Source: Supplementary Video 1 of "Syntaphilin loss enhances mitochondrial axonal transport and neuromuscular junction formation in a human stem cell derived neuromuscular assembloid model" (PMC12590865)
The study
The authors build a human 3D model of the neuromuscular junction. Spinal cord organoids made from human embryonic stem cells (RC17 line) are fused at about day 24 with spheroids grown from human primary skeletal myoblasts, giving a "neuromuscular assembloid". They characterise the model, then use it to test the role of syntaphilin, a protein that anchors mitochondria in axons.

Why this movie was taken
It is part of the basic description of the wild-type assembloid, with no drug or stimulation mentioned. It is a single panel, apparently colour transmitted light with no fluorescent marker, so colour reports nothing specific. The frames show part of a thick tissue with its edge at lower left; clear background lies outside it. The paper does not say which part of the assembloid is in view, nor its age. There are 427 frames; frame interval, duration and scale are not given, and no clock or scale bar is visible in the two frames seen.

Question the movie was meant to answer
Does an unstimulated assembloid show any movement of its own, and if so, where in the field and with what timing?

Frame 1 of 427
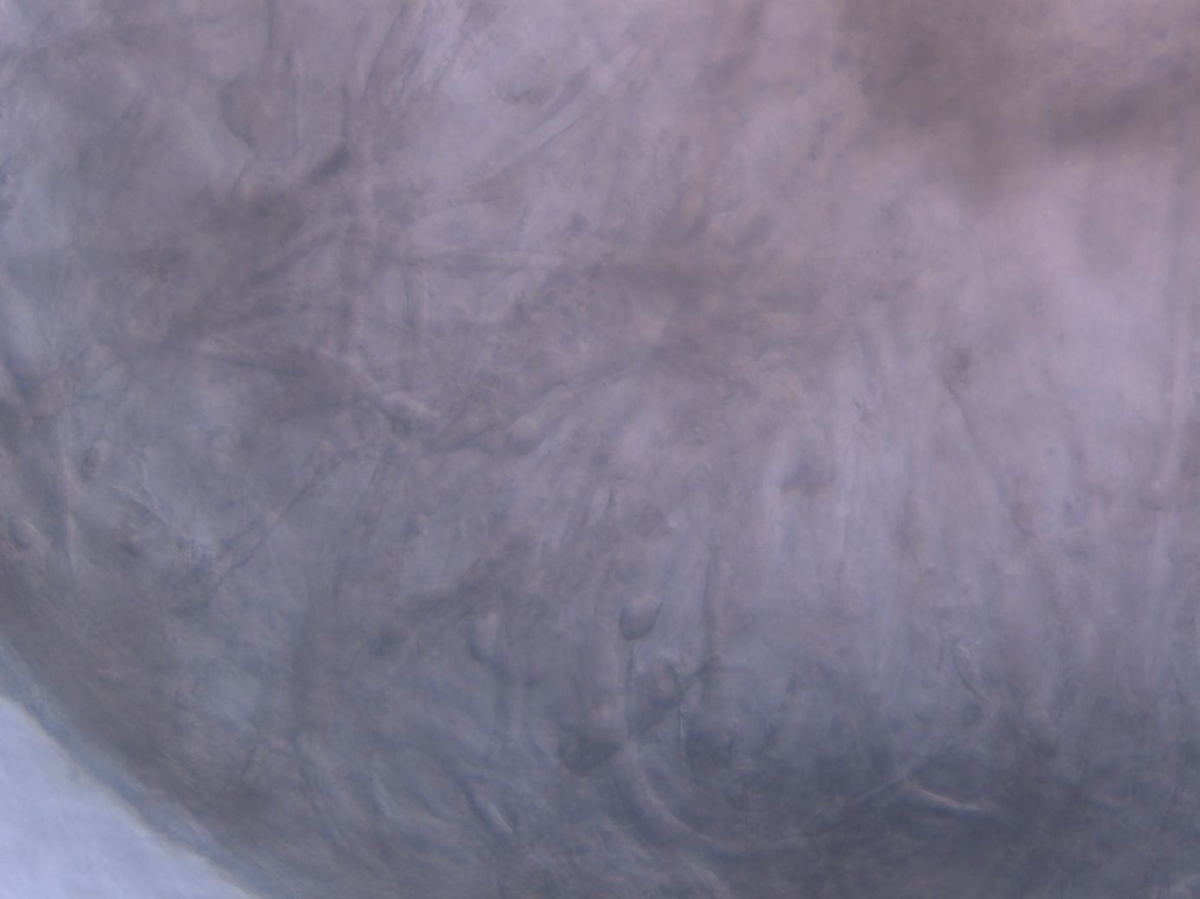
The assembloid joins two human tissues: a spinal cord organoid, which should contain motor neurons, and a spheroid of primary skeletal myoblasts, which can fuse into multinucleated myotubes. In a working neuromuscular junction, a motor axon's action potential releases acetylcholine, receptors depolarise the muscle membrane, and calcium released from the sarcoplasmic reticulum lets myosin pull on actin until calcium is pumped back. With no drug or stimulus mentioned, this recording asks whether the tissue moves by itself. Myotubes grown from primary human muscle without neurons typically do not contract, and begin to do so once spinal cord innervates them [PMC7909653]. Spontaneous twitching here would therefore suggest nerve drive, but movement alone would not prove transmission.

In this frame the tissue is intact and bounded by a smooth, compact rim. Inside, long thin profiles run in parallel bundles in some areas and converge or cross in others, with rounded bodies, probably cells, scattered among them. The long profiles could be myotubes, which would make this muscle-rich tissue, but neurite bundles or fibroblast-like cells remain possible without markers, and no striations are resolved. A denser mass deep in the tissue, away from the rim, is thicker or out of focus. A single frame cannot tell rest from contraction, so it serves as the positional reference for any later shortening or recoil.

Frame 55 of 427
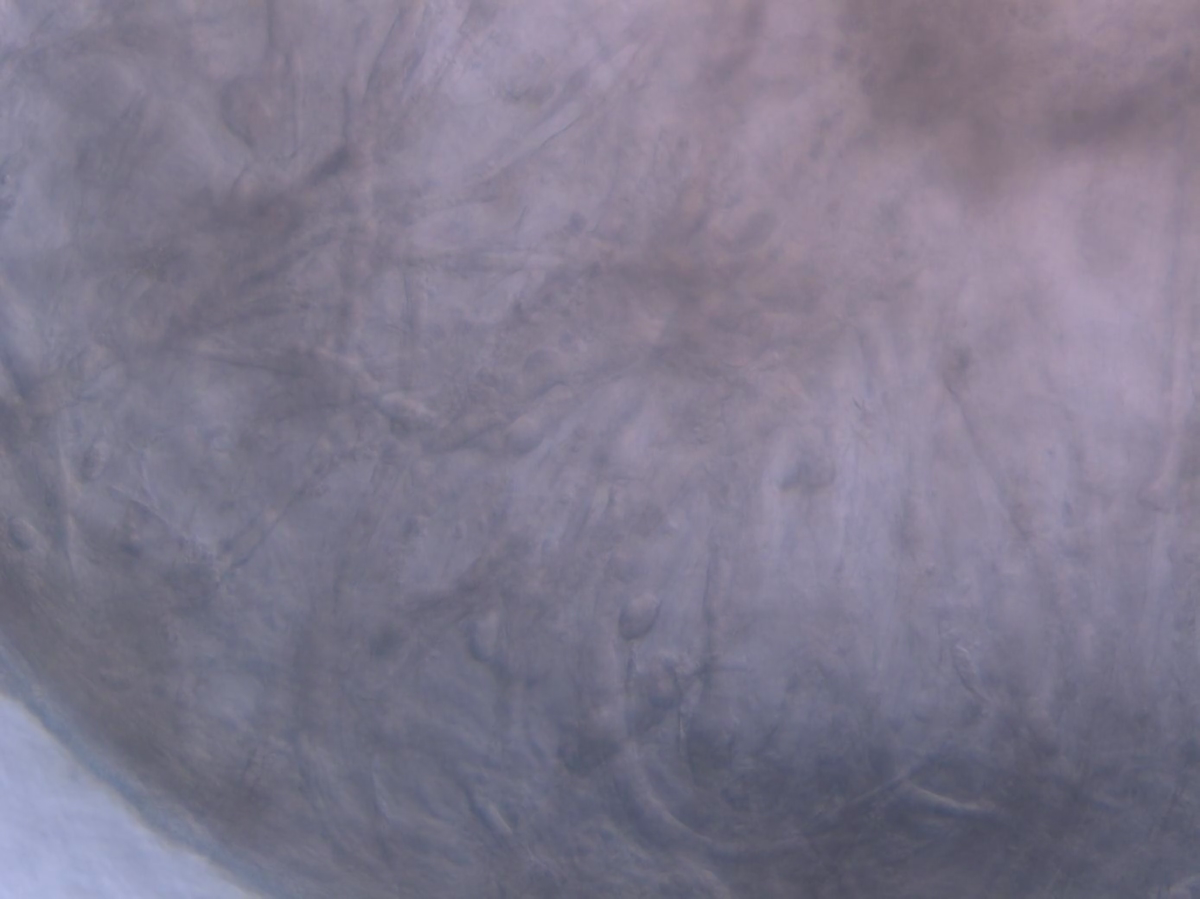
The tissue starts almost perfectly still and then begins to twitch in small, separate places, probably as individual groups of myotubes become active. For about the first 24 frames no part moves by even a twentieth of the stalked cell's width. From frame 25 the long fibres near the dense mass start to jerk. From frame 31 the upright fibre near the rim, with the small rounded cell beside it, jumps inward by about a tenth of a cell width at frames 31, 41 and 47. The rim itself is pulled inward at 47, 50 and 55. Each movement usually appears in one frame and is gone in the next, or the one after, while most of the tissue stays put.

Such fast, fully reversed, local displacement fits a few myotubes shortening together and being pulled back by the elastic matrix as calcium is cleared. A focus change would alter the whole field, so it fits poorly. The different places mostly fire apart, as expected if separate motor neurons or separate myotubes set them off; the movie cannot say which. No whole-tissue contraction occurs.

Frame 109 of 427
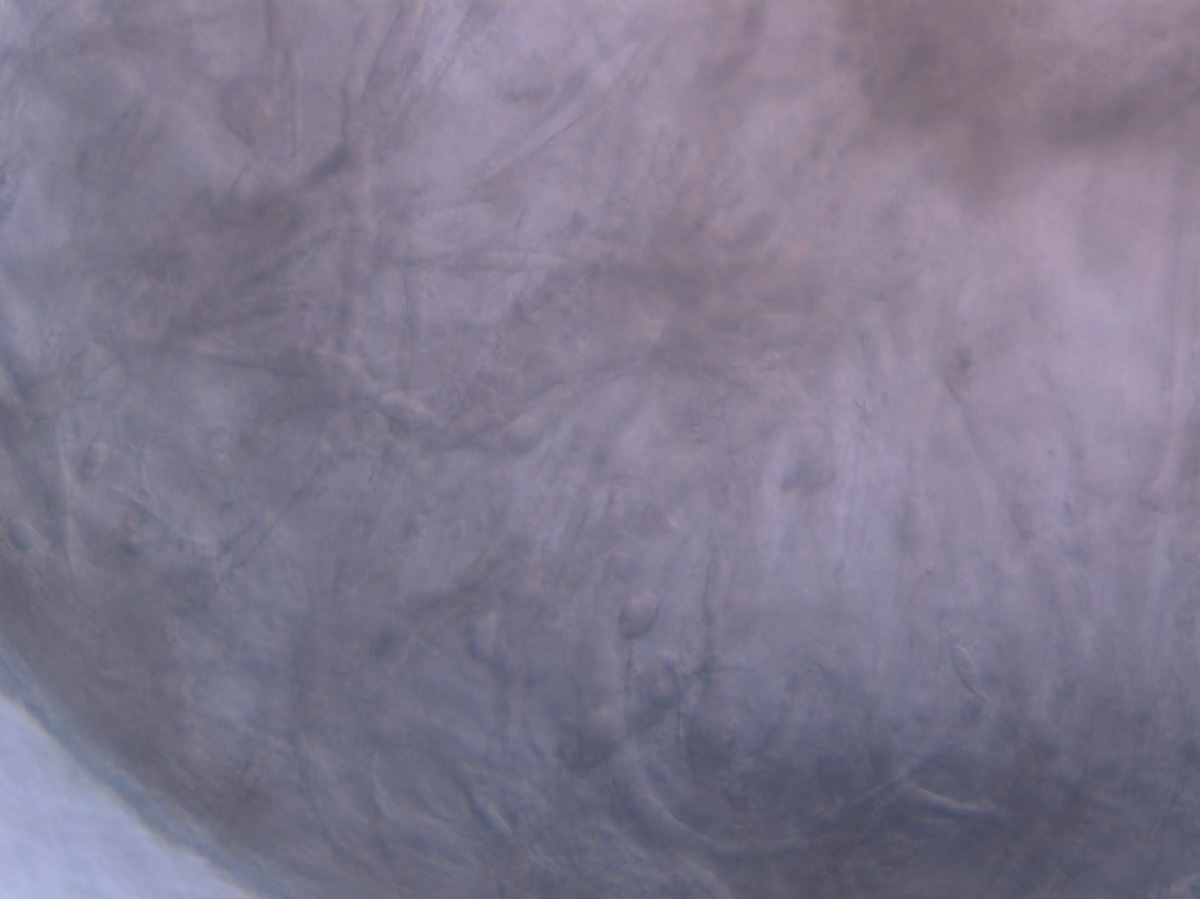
Local twitching becomes frequent, with about two thirds of the frames now showing at least one small part of the tissue displaced. The upright fibre near the rim jumps inward at frames 62, 73, 87 and 99, each time by about a tenth of a cell width and almost fully back within a frame or two. The rim and the cells just inside it are pulled inward together at 93 and 100, and the long fibres near the dense mass jerk repeatedly. At frame 91 a patch between the bright tip of the converging profiles and the rim darkens for a single frame, probably because fibres there thicken or tilt. The stalked cell and most of the deeper tissue barely move.

These places act sometimes together and often alone, at irregular intervals. That resembles separate motor units, each a motor neuron with the fibres it drives, firing asynchronously, although coupled or self-exciting myotubes could look similar. Activity is clearly higher than at the start, so the excitability of nerve, muscle or both is probably rising. There is still no sustained or tissue-wide contraction.

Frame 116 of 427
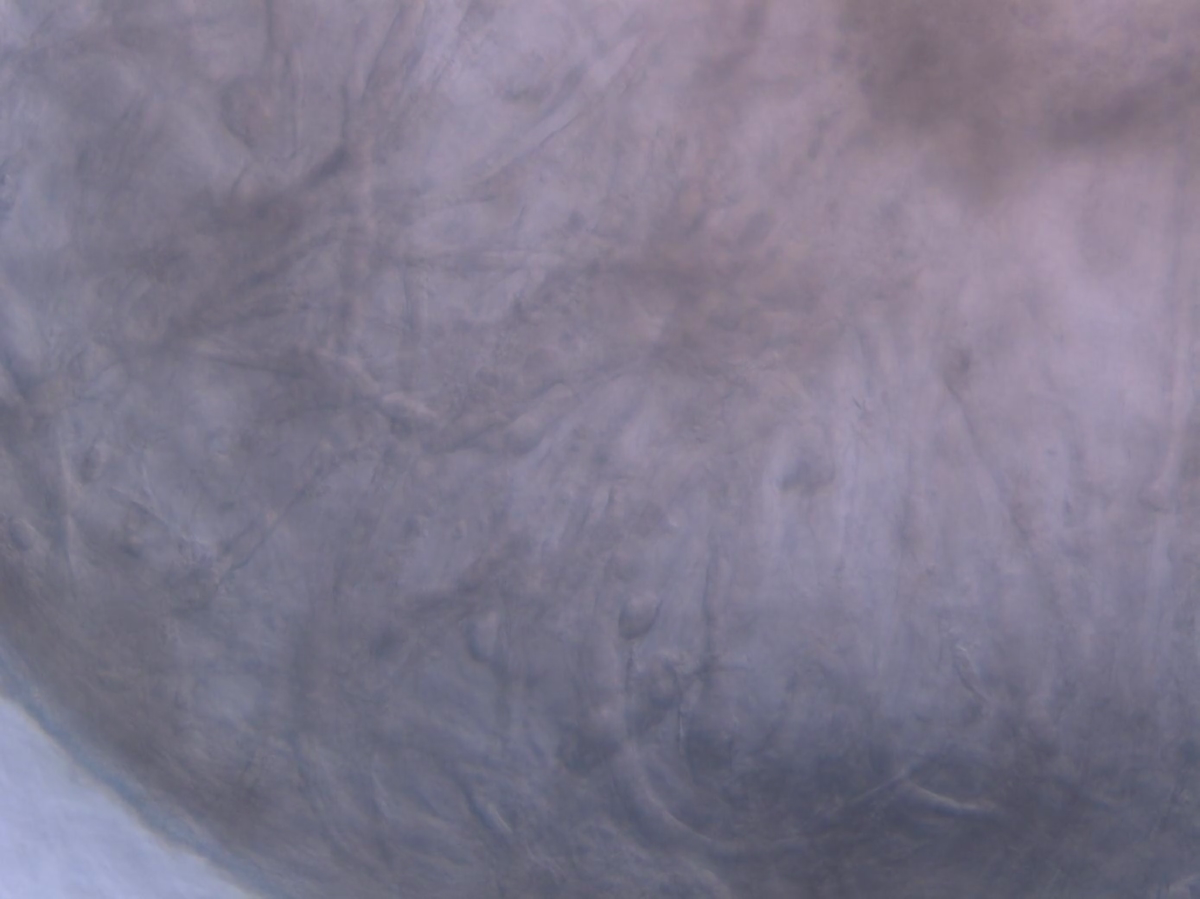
Local twitching continues at a high rate, with small parts of the tissue displaced in nearly every frame, but the assembloid still makes no coordinated contraction. The upright fibre near the rim jumps inward at frame 112. The long fibres near the dense mass are pulled at frames 114 and 116 by about an eighth of a cell width and spring partly back between. At 114 the patch between the bright tip of the converging profiles and the rim also darkens for one frame, as it did at 91, so it is probably another small group of fibres shortening or tilting, not a random flicker.

The stalked cell and most other tissue hold their places, so each pull spreads only a short way through the matrix before it fades. Muscle activity is therefore present but divided among small groups. Asynchronous firing of individual motor neurons would explain this well, with uncoordinated self-excitation of myotubes as the alternative. The frames do not show whether anything is about to recruit the groups together.

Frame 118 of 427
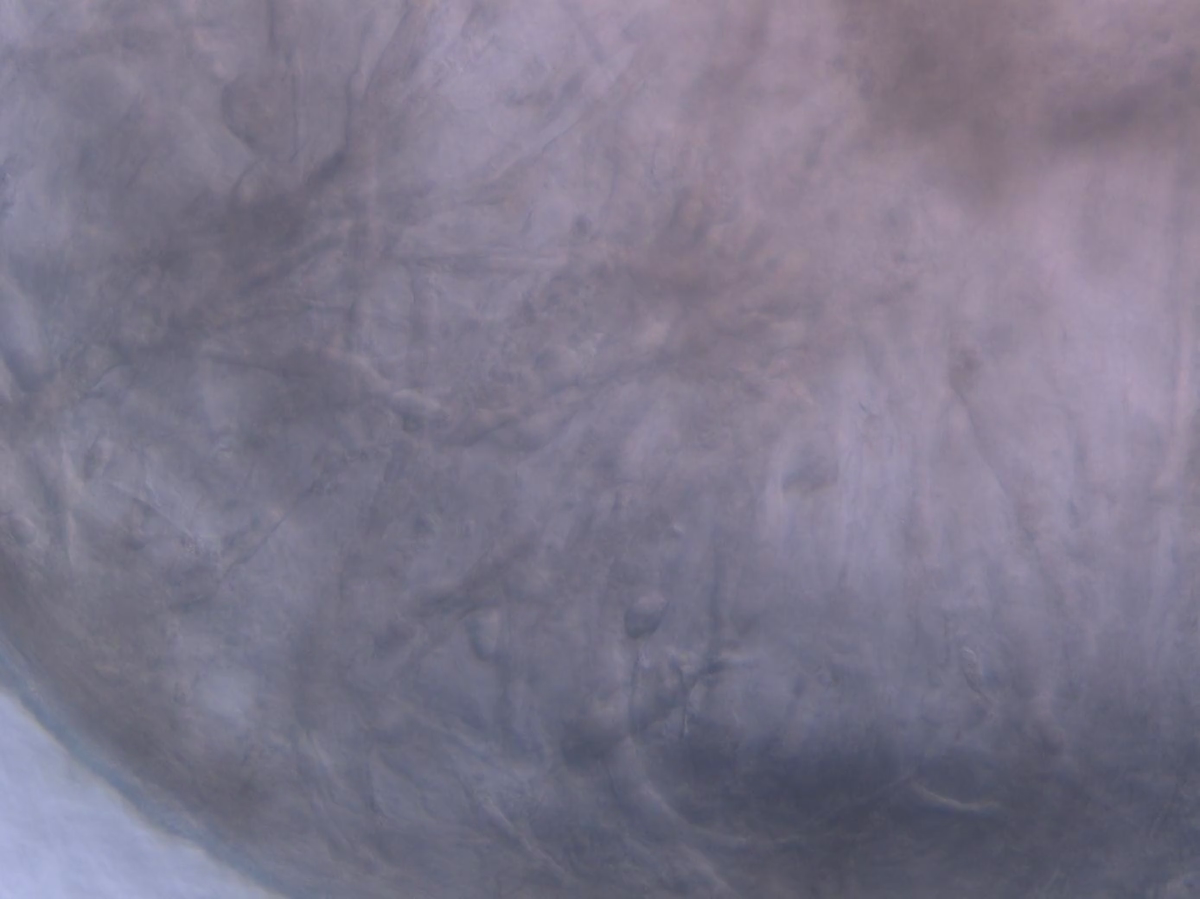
The assembloid now contracts as a whole: at frame 117 nearly all of the tissue in view is displaced within one frame, and the new position is held at 118. The movement is several times larger than the earlier local twitches. The long fibres near the dense mass and the bright tip of the converging profiles shift most, by up to about a third of a cell width, and they move toward each other, so the tissue between them shortens by about 5%. The stalked cell moves by only about a tenth of its width. The rim jumps inward at 117, then gives most of that back while sliding along its own length.

Opposing movements in neighbouring regions mean pull within the tissue, which sliding of the sample or a focus change would not produce. Layers also shift in depth: the oval cell below the stalked cell dissolves and a branching profile sharpens there, as expected if bulging tissue carries cells through the focal plane. Many myotube groups must have been recruited at almost the same moment. A synchronous burst of spinal motor neurons is a likely trigger, but spread between coupled myotubes cannot be excluded.

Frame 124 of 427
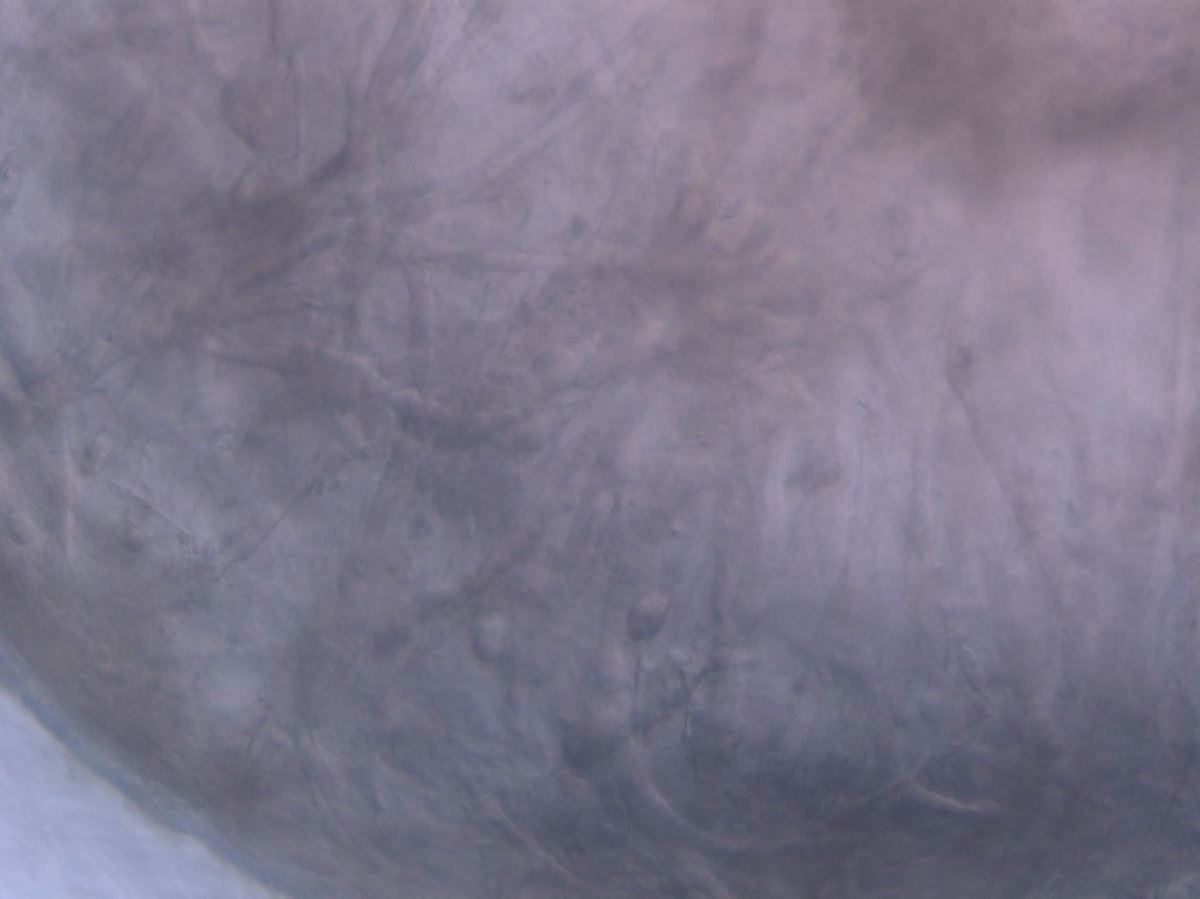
The tissue stays contracted. Its displacement peaks near frame 119 and at 124 is still about nine tenths of that peak. The long fibres near the dense mass and the bright tip of the converging profiles remain drawn toward each other, and the oval cell below the stalked cell is still lost among branching profiles. The rim stays shifted along its length. Small local movements ride on top of this held position, and the patch rimward of the convergence darkens and lightens from frame to frame.

A single muscle twitch would rise and fall without a plateau. Holding for many frames points instead to repeated activation, with calcium kept high so that crossbridges keep cycling, as in tetanus. A motor neuron burst would supply such a train of action potentials; prolonged depolarisation of the myotubes could do the same. The ripples suggest that individual fibre groups are not perfectly fused or synchronised. The slight decline could reflect fatigue, loss of some fibres from the group or a viscoelastic matrix yielding.

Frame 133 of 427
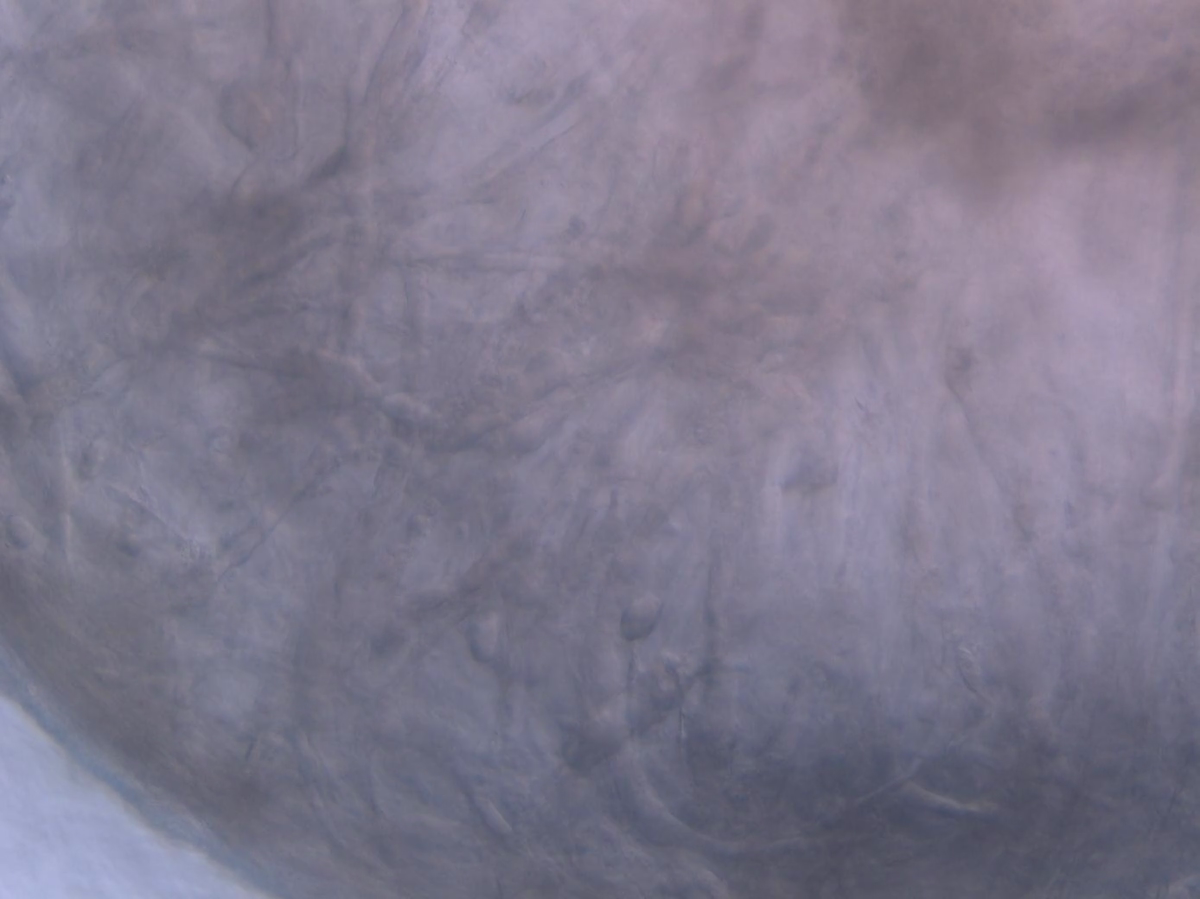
The contraction is held, sagging only slowly, until frame 132, and then begins to let go abruptly at 133. At 132 the tissue still keeps about four fifths of its peak displacement, and the region between the long fibres and the bright tip of the convergence is still shortened by about 3%. In the single step to 133 roughly half of the remaining displacement disappears. The rim slides back along its length, and around the stalked cell the oval cell begins to re-form as the branching profile softens.

The slow sag followed by a sudden release is informative. Passive creep of matrix or fading fatigue would not end this sharply. The drive to many fibres probably stopped together, as when a motor neuron burst ends, after which calcium is pumped back, crossbridges detach and the stretched matrix pulls the tissue home. The contraction has lasted about 16 frames, far longer than the one- or two-frame local twitches before it, though its duration in seconds is unknown.

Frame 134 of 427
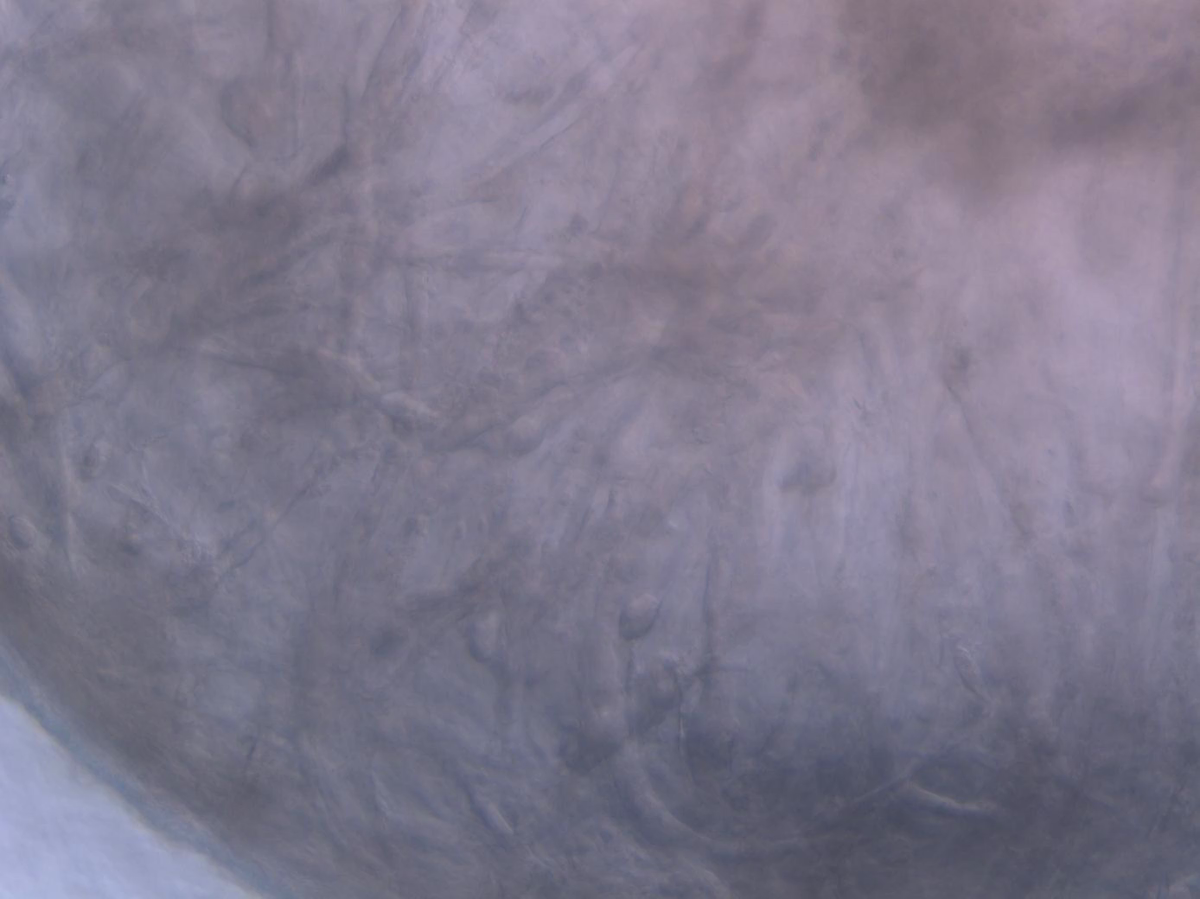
Relaxation is completed here, as the whole tissue snaps back to within a small fraction of a cell width of its resting position. Every region moves opposite to its displacement at frame 117: the long fibres near the dense mass and the bright tip of the convergence separate again, the rim returns, and the oval cell below the stalked cell regains its resting appearance. The rounded body that comes into view beside the convergence, and the small changes in sharpness nearer the rim, belong to this recoil.

Most of the return takes only two frames, 133 and 134, nearly as abrupt as the onset. Once myosin stops pulling, the matrix and the stretched fibres act as springs. The near-complete recovery shows that the contraction deformed the tissue elastically and did not rearrange it. A full cycle of fast onset, held contraction and fast release at one focal setting is strong evidence for muscle, although it cannot show whether motor axons started or stopped it.

